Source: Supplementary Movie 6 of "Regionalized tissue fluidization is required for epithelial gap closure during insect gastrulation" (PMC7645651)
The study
The authors film gastrulating embryos of the red flour beetle, Tribolium castaneum, to learn how the serosa, a non-dividing extraembryonic cell sheet, comes to cover the ellipsoidal egg. They combine live imaging, cell segmentation, laser cuts and gene knock-down.

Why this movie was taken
To follow non-muscle myosin II over the whole egg surface. The embryo was injected with mRNA for Tc-sqh-eGFP, the myosin regulatory light chain fused to eGFP; no knock-down is described. Colour shows intensity only: blue is low, green is high. Multi-view light-sheet stacks were fused and unrolled into one flat map: dorsal in the middle, the two ventral halves at top and bottom, anterior to the left. Shapes are distorted near the map edges. Fluorescent beads were embedded around the sample. Arrows in the movie were added by the authors. Imaged at 22 °C; clock in hh:mm, 00:00 to 14:51, about 11 min per frame. Zero is the last (12th) synchronous nuclear division round. No scale bar in the frames shown.

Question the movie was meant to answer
Where is myosin found across the egg surface, and does its distribution change over time?

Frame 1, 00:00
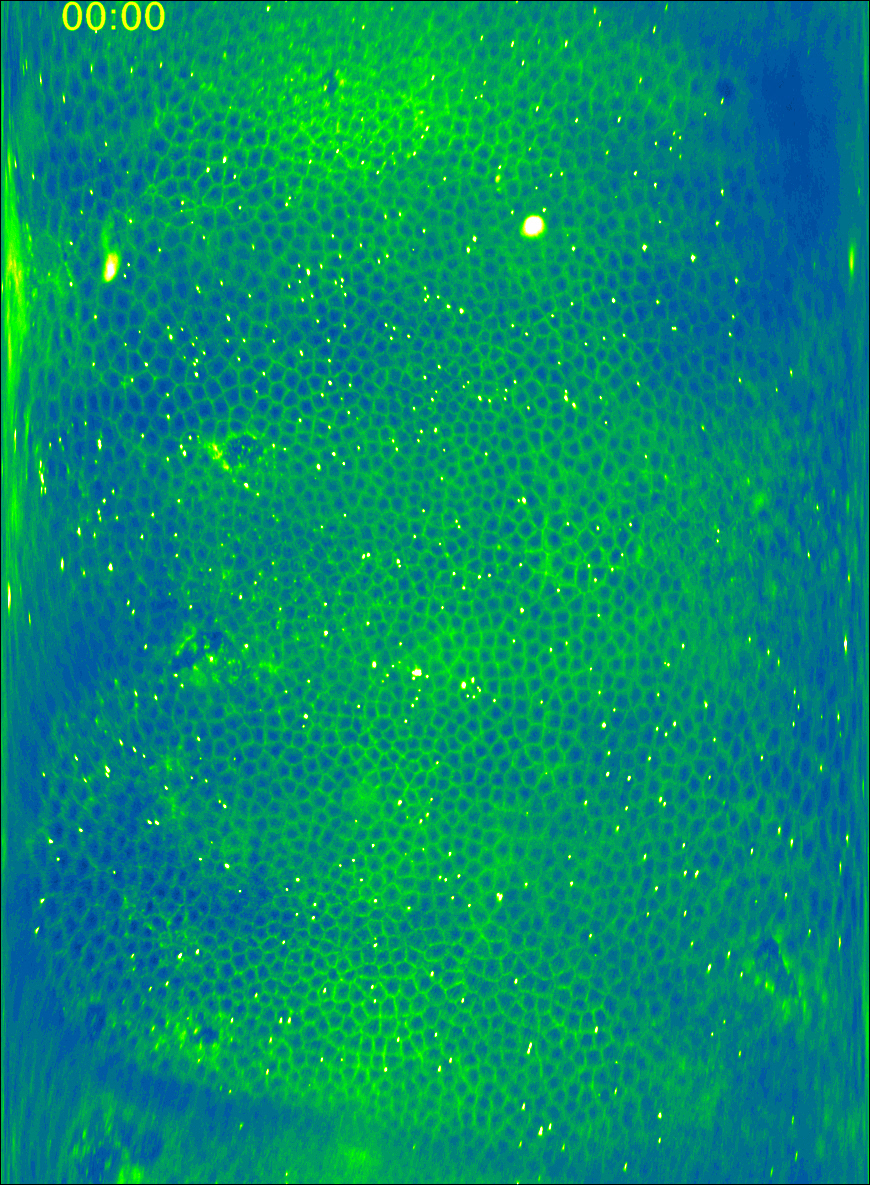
The Tribolium egg is wrapped at this stage by a single-layered blastoderm over yolk. In Tribolium, anterior-dorsal blastoderm normally becomes serosa, whose cells stop dividing, flatten and spread, while the rest forms the embryo proper and amnion. The embryo condenses and folds inward as the serosa is drawn over it and closes ventrally. Non-muscle myosin II pulls on actin filaments, so it can tense cell borders, constrict cell surfaces or form supracellular cables. Tagged regulatory light chain shows where myosin accumulates, though not directly how much force it makes; the movie asks whether a uniform sheet develops regional differences in contractility as it reshapes.

Just after the last synchronous division, the blastoderm still looks like one tissue. Myosin outlines small, similarly sized polygonal units around darker centres, in a honeycomb running from dorsal to ventral. This fits actomyosin at the borders partitioning the former syncytium, although a surface map cannot show whether each cell is closed basally. The sheet is not yet intact: a few dark patches, about three to four cells wide and partly rimmed by myosin, interrupt it, two on the anterior-dorsal side and others on the posterior and anterior flanks. They are probably holes in the blastoderm; passing holes and fractures also occur in other wild-type Tribolium blastoderms [PMC6794076], though injection damage could add to them. I see no cable, fold or sharp serosa–embryo boundary. Broad differences, including the weak signal near part of the posterior pole, probably reflect uneven mRNA spread or imaging depth as much as biology; most isolated bright points away from the holes are embedded beads.

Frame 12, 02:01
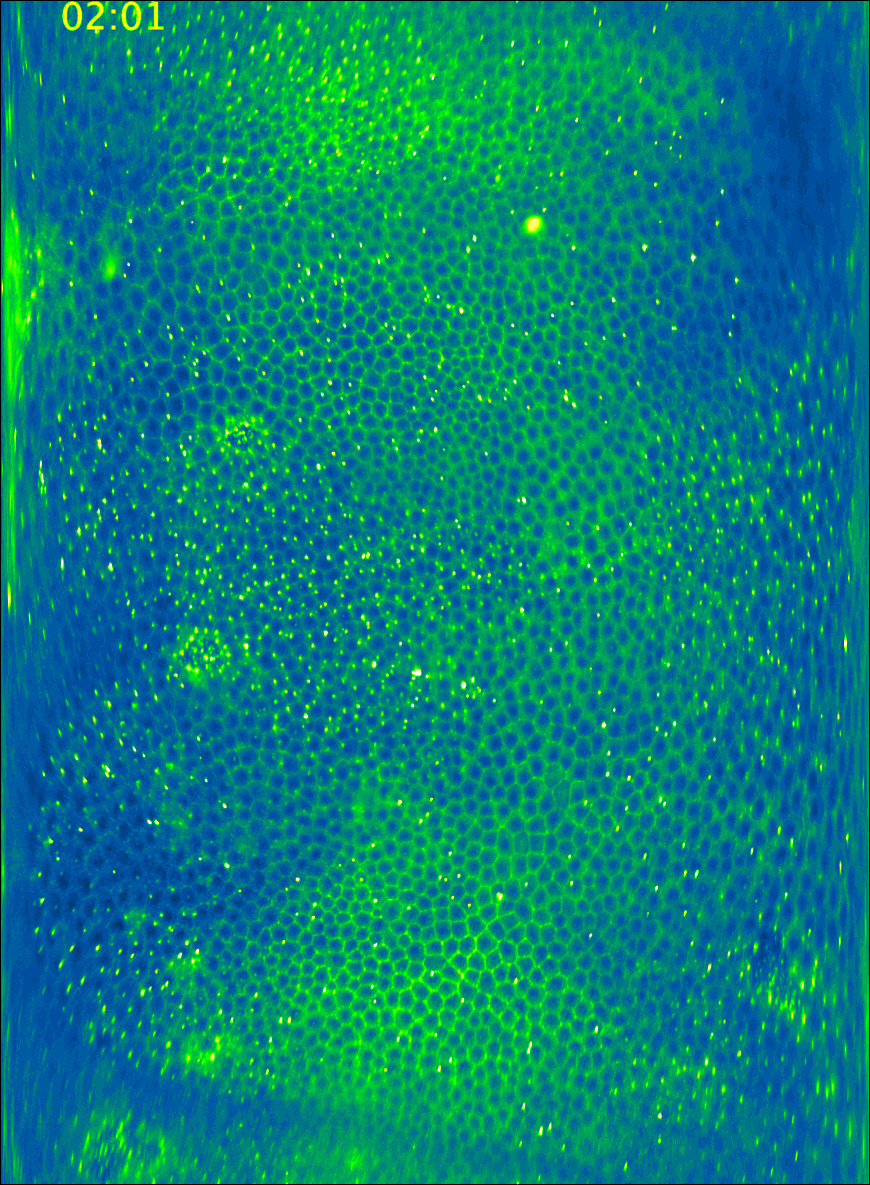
The blastoderm is probably finishing cellularization, with myosin shifting from a continuous honeycomb to compact foci in many cells. From about 00:33–00:44, new puncta appear and multiply at roughly cell-sized spacing, levelling off by about 02:01. By then they are dense across the anterior and central dorsal side, near the posterior pole and in parts of the ventral side, and outlines have faded in much of the dorsal patch. Broad lateral areas still keep clear polygonal borders.

My best guess is that contractile actomyosin rings at the cells' basal openings are tightening toward points, sealing the cells from the yolk. Apical foci, or the mapped layer cutting cells at different depths, could give a similar pattern, so the patchiness may reflect timing or depth rather than fate.

The holes in the sheet are also being repaired. Myosin foci fill the two anterior-dorsal ones and the posterior-flank one, crowding more densely than in the surrounding cells, and the more ventral of the dorsal pair rounds up to a dotted disc by 02:01. Contraction of cells or protocells at these sites would draw the edges together.

Unlike the embedded beads, which were there at the start, most of the new points are probably cellular myosin. Elsewhere the cells barely change position, and no cable or fold has formed: myosin is reorganizing before large-scale tissue flow.

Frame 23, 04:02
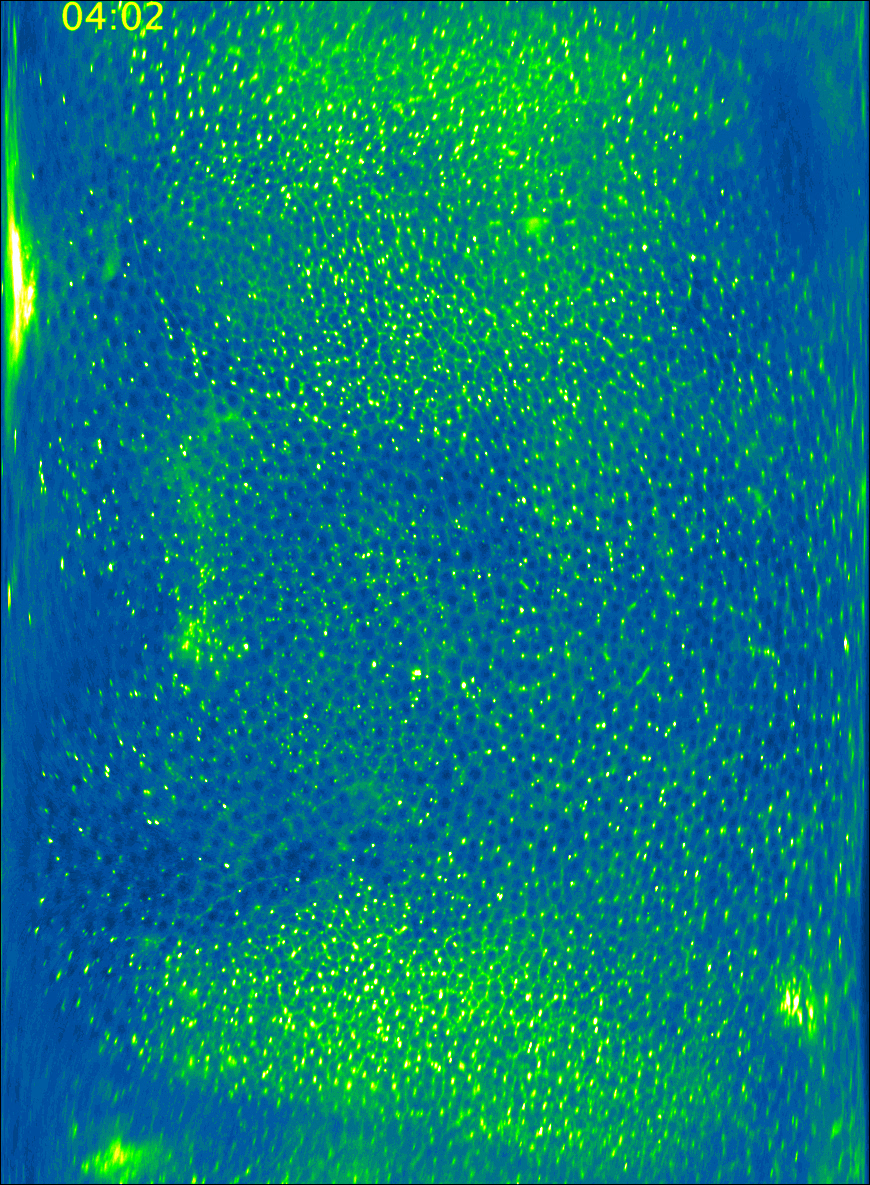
The future embryonic tissue has probably gone through a further, unsynchronized round of cell division, while the anterior-dorsal cells, the likely serosa, have not. From about 02:34, myosin gathers into short bars and arcs about a cell wide, first on the dorsal side just behind the anterior-dorsal patch, then over lateral, ventral and posterior regions until at least 03:40; most then give way to compact dots. Cytokinetic rings tightening into midbody remnants would produce this sequence, and the finer mesh now seen in lateral areas fits smaller daughter cells. In other Tribolium embryos the germ rudiment likewise divides once cellularized, whereas the serosa spreads without dividing [PMC6794076]. Basal closure could still contribute, since depth is not resolved.

The anterior-dorsal cells show few such bars; their foci persist, slightly dimmer, among larger, weakly outlined cells. The two fates therefore now appear to differ in both cell cycle and myosin pattern. A thin oblique myosin line, beaded with puncta, appears on one anterior-lateral flank between about 03:29 and 04:02, between larger dorsal-anterior and smaller embryonic cells, and may be the first trace of their boundary; I see no line across the dorsal side.

The holes have closed: by 02:56 the two dorsal ones are compact myosin-rich spots joined by a diffuse streak, and the posterior-flank one becomes a bright cluster by 04:02. Cells have shifted little otherwise, so this patterning still precedes major tissue flow.

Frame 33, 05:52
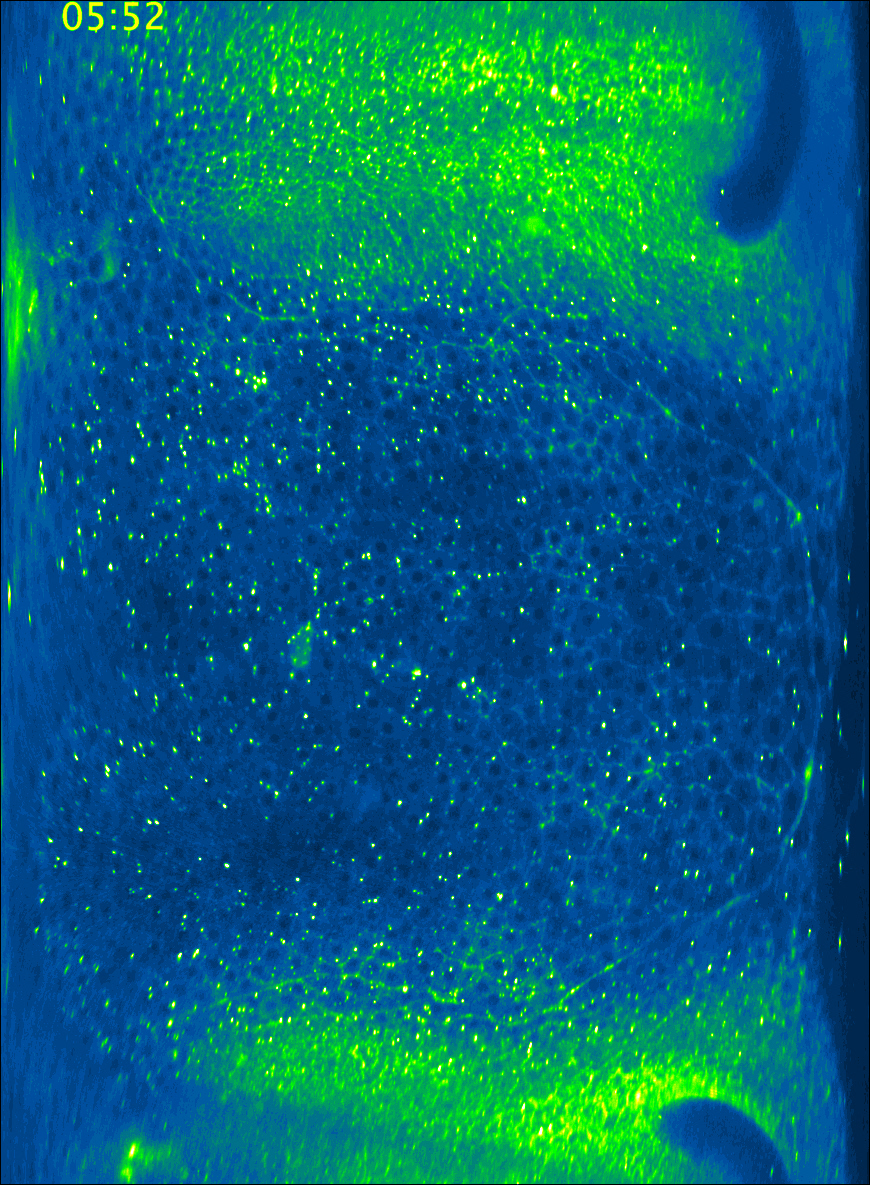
Gastrulation movements have begun: the embryo condenses ventrally and folds in at its posterior end while the serosa expands over the dorsal side. The posterior edge draws inward first, from about 04:13–04:24, ventrally before dorsally. By 05:30 a dark posterior pit opens, and by 05:52 a horseshoe-shaped furrow bounds the posterior germband. This fits the primitive pit becoming the posterior amniotic fold, whose dorsal lip rolls over the posterior pole [PMC6794076].

The boundary myosin line now becomes a cable. On the anterior flank the earlier oblique line sharpens in place; on the dorsal side a faint arc is clear near 04:57. The arc moves posteriorly by about an eighth of the mapped egg length until 05:30, then about twice as fast to near the pole by 05:52, joining lateral stretches on both flanks. This probably marks the serosa–amnion boundary. Posterior infolding probably pulls dorsal tissue along, with the cable resisting or smoothing the edge; whether the cable itself shortens cannot be read here, because the flat map exaggerates widths near the pole.

Serosal cells widen, lose most of their foci and dim overall, but keep brighter meshes near the cable. A bright remnant of one closed hole rides posteriorly with them from about 04:46. Embryonic myosin holds or brightens, through crowding, recruitment or both.

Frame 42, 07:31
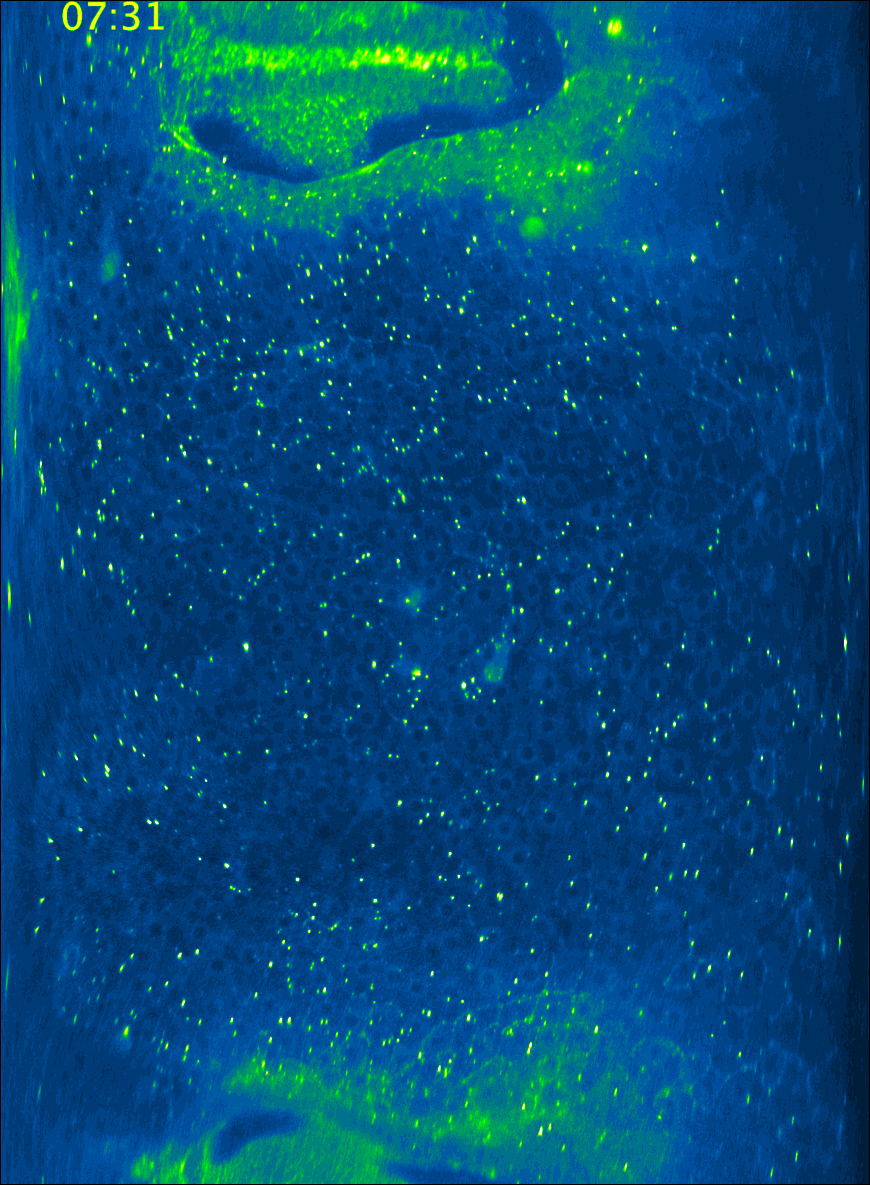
The serosa has passed the egg's widest part and is closing over the embryo from behind and the sides. The myosin cable leaves the dorsal surface around the posterior pole by about 06:14, and large, myosin-poor serosal cells then cover the dorsal side. The bright remnant of a closed blastoderm hole, lying in the dorsal serosa, reports this sheet's flow: it moves posteriorly at about 3% of the mapped egg length per 11 min until 06:47, then slows to about half that or less.

Ventrally, the posterior fold advances toward the head while its furrow lengthens along the flank. At 06:36 myosin brightens sharply beside the head region, by 06:47 a second pocket opens there, and a myosin-lined edge links the two. The authors' arrow marks a bright line just outside the posterior rim, probably the cable. By 07:31 the folds frame a shrinking serosal window. A shortening boundary could now act as a purse-string, though myosin alone does not prove tension, and serosal cells would probably have to leave the edge as it shrinks. The cells stretched toward it near 06:36 fit pulling.

Within the window, the myosin band along the embryo's midline roughly doubles or more in contrast, probably marking mesoderm infolding.

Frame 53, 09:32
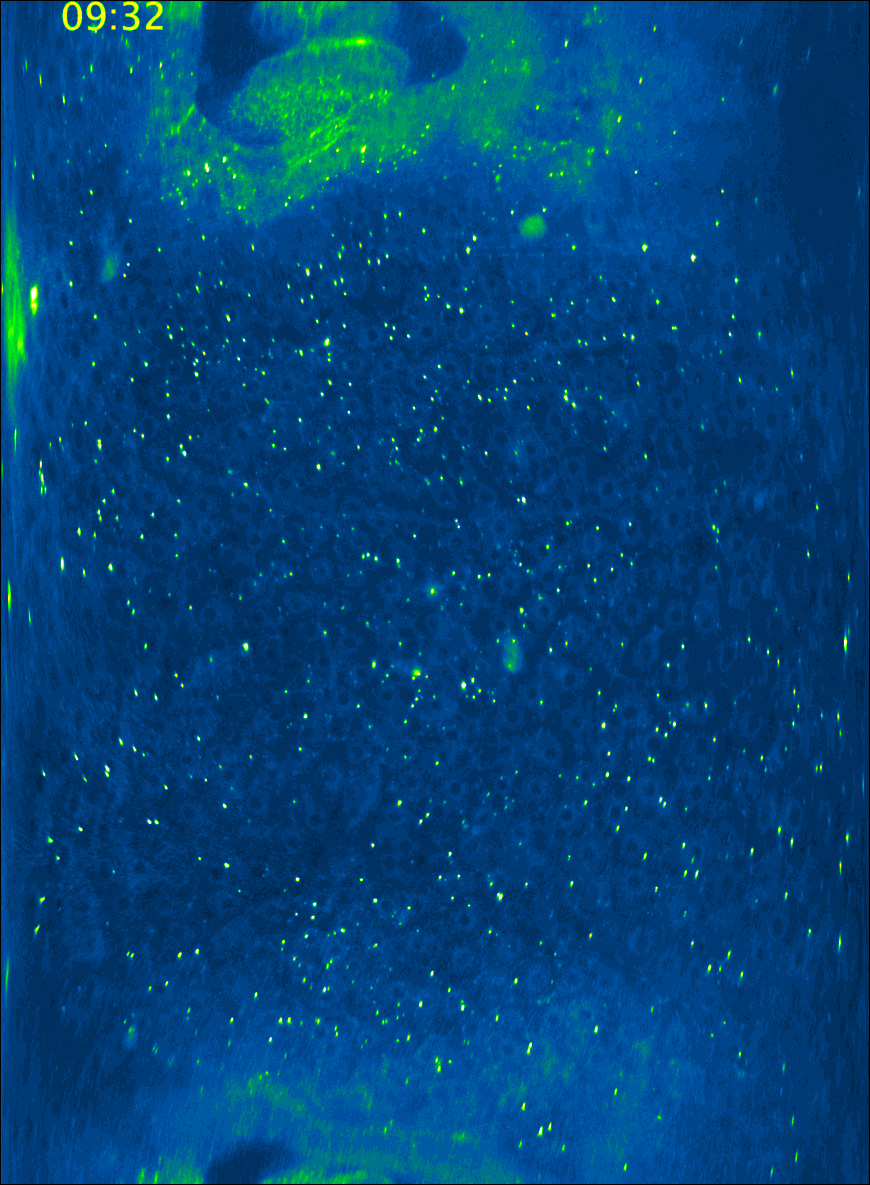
The folds are closing further over the embryo ventrally, but more slowly, while the dorsal serosa has almost stopped moving. The posterior rim advances toward the head mostly before about 08:48. On both flanks the furrow beside the embryo narrows until only dark anterior and posterior pockets are obvious. Between them an oval, myosin-meshed domain remains exposed or shows through the thin serosa; it is probably one of the paired head lobes, which sit on either side of the midline in the window, with dark spaces before and behind them, in another embryo from this study with labelled nuclei. The bright midline shortens to a small arc, from coverage, infolding or tissue contraction.

From about 08:15, the sharp lateral rim gives way to parallel, oblique myosin strands. These are probably rim and amniotic-fold cells compressed or stretched along the closing edge. They fit tension persisting locally, though recoil after a cut would be needed to prove it.

The bright hole remnant in the dorsal serosa stops by about 07:53 and then barely shifts. Serosal borders fade, leaving weak rings around dark, probably nuclear, centres. Low cortical myosin may keep this sheet compliant; dilution of the injected reporter could add to the dimming.

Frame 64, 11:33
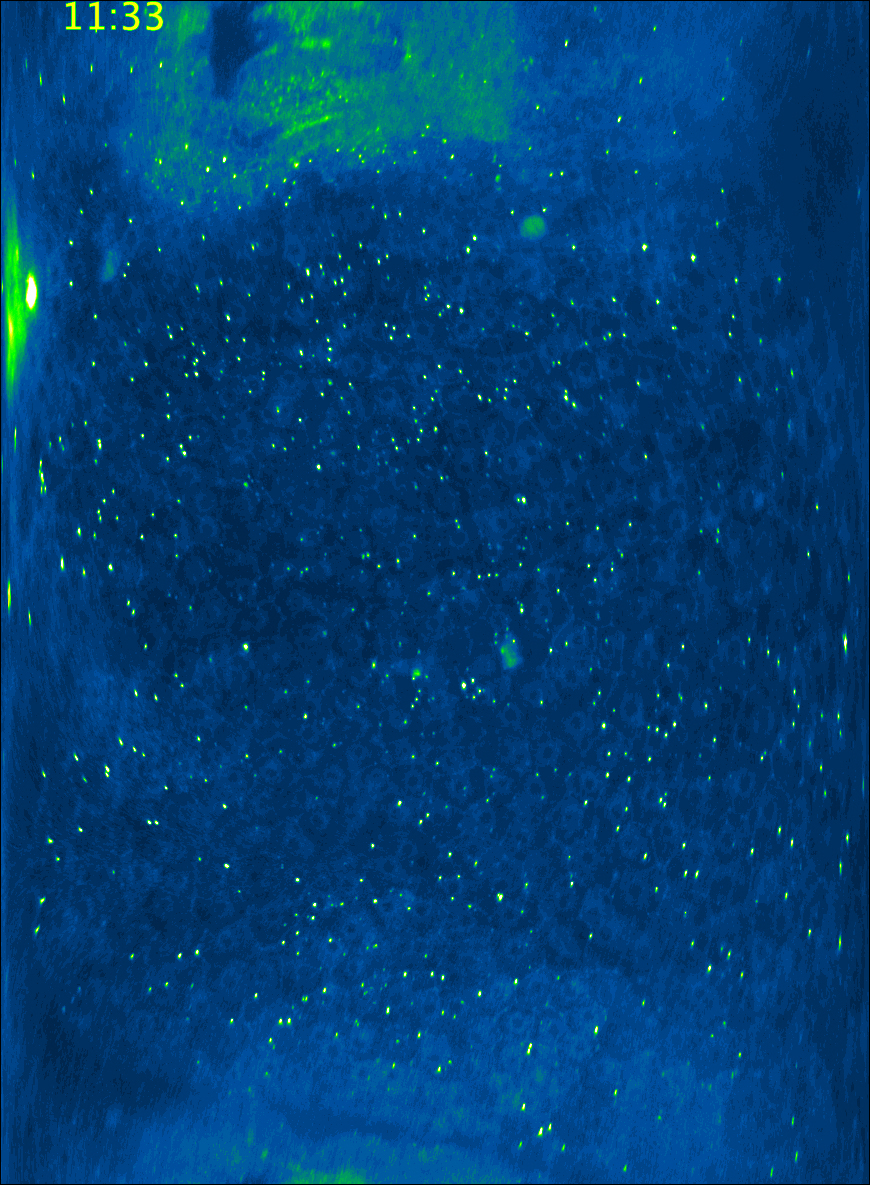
The serosal window keeps closing, now at a slow, nearly steady pace, with the embryo increasingly lying beneath a continuous sheet. Its posterior rim creeps toward the head at about 4% of the mapped egg length per hour, and the posterior pocket in front of that rim narrows to a trace by about 11:22. By 11:33 a short, curved myosin line marks this rim, while the anterior pocket stays open. On the map half that holds less of the ventral midline, the anterior pocket shrinks across the map edge, leaving only a sliver by about 11:11. That is expected of one window shrinking toward a midline lying just inside the other half, so it is not evidence that the flanks close out of step. The head-lobe mesh blurs into its surroundings and the midline arc shortens, as expected if tissue is being covered or moving below the mapped surface.

Oblique myosin strands remain beside the head region but are less sharp. Contractile myosin therefore appears concentrated at the last closing area, or in embryonic tissue seen through the serosa. The dorsal serosa is nearly stationary, keeping its faint rings around nuclei without obvious division.

At the anterior pole, a compact body brightens and enlarges until about 10:38, then roughly holds steady. It may be a cell clump or extruded material; its relation to closure is unclear.

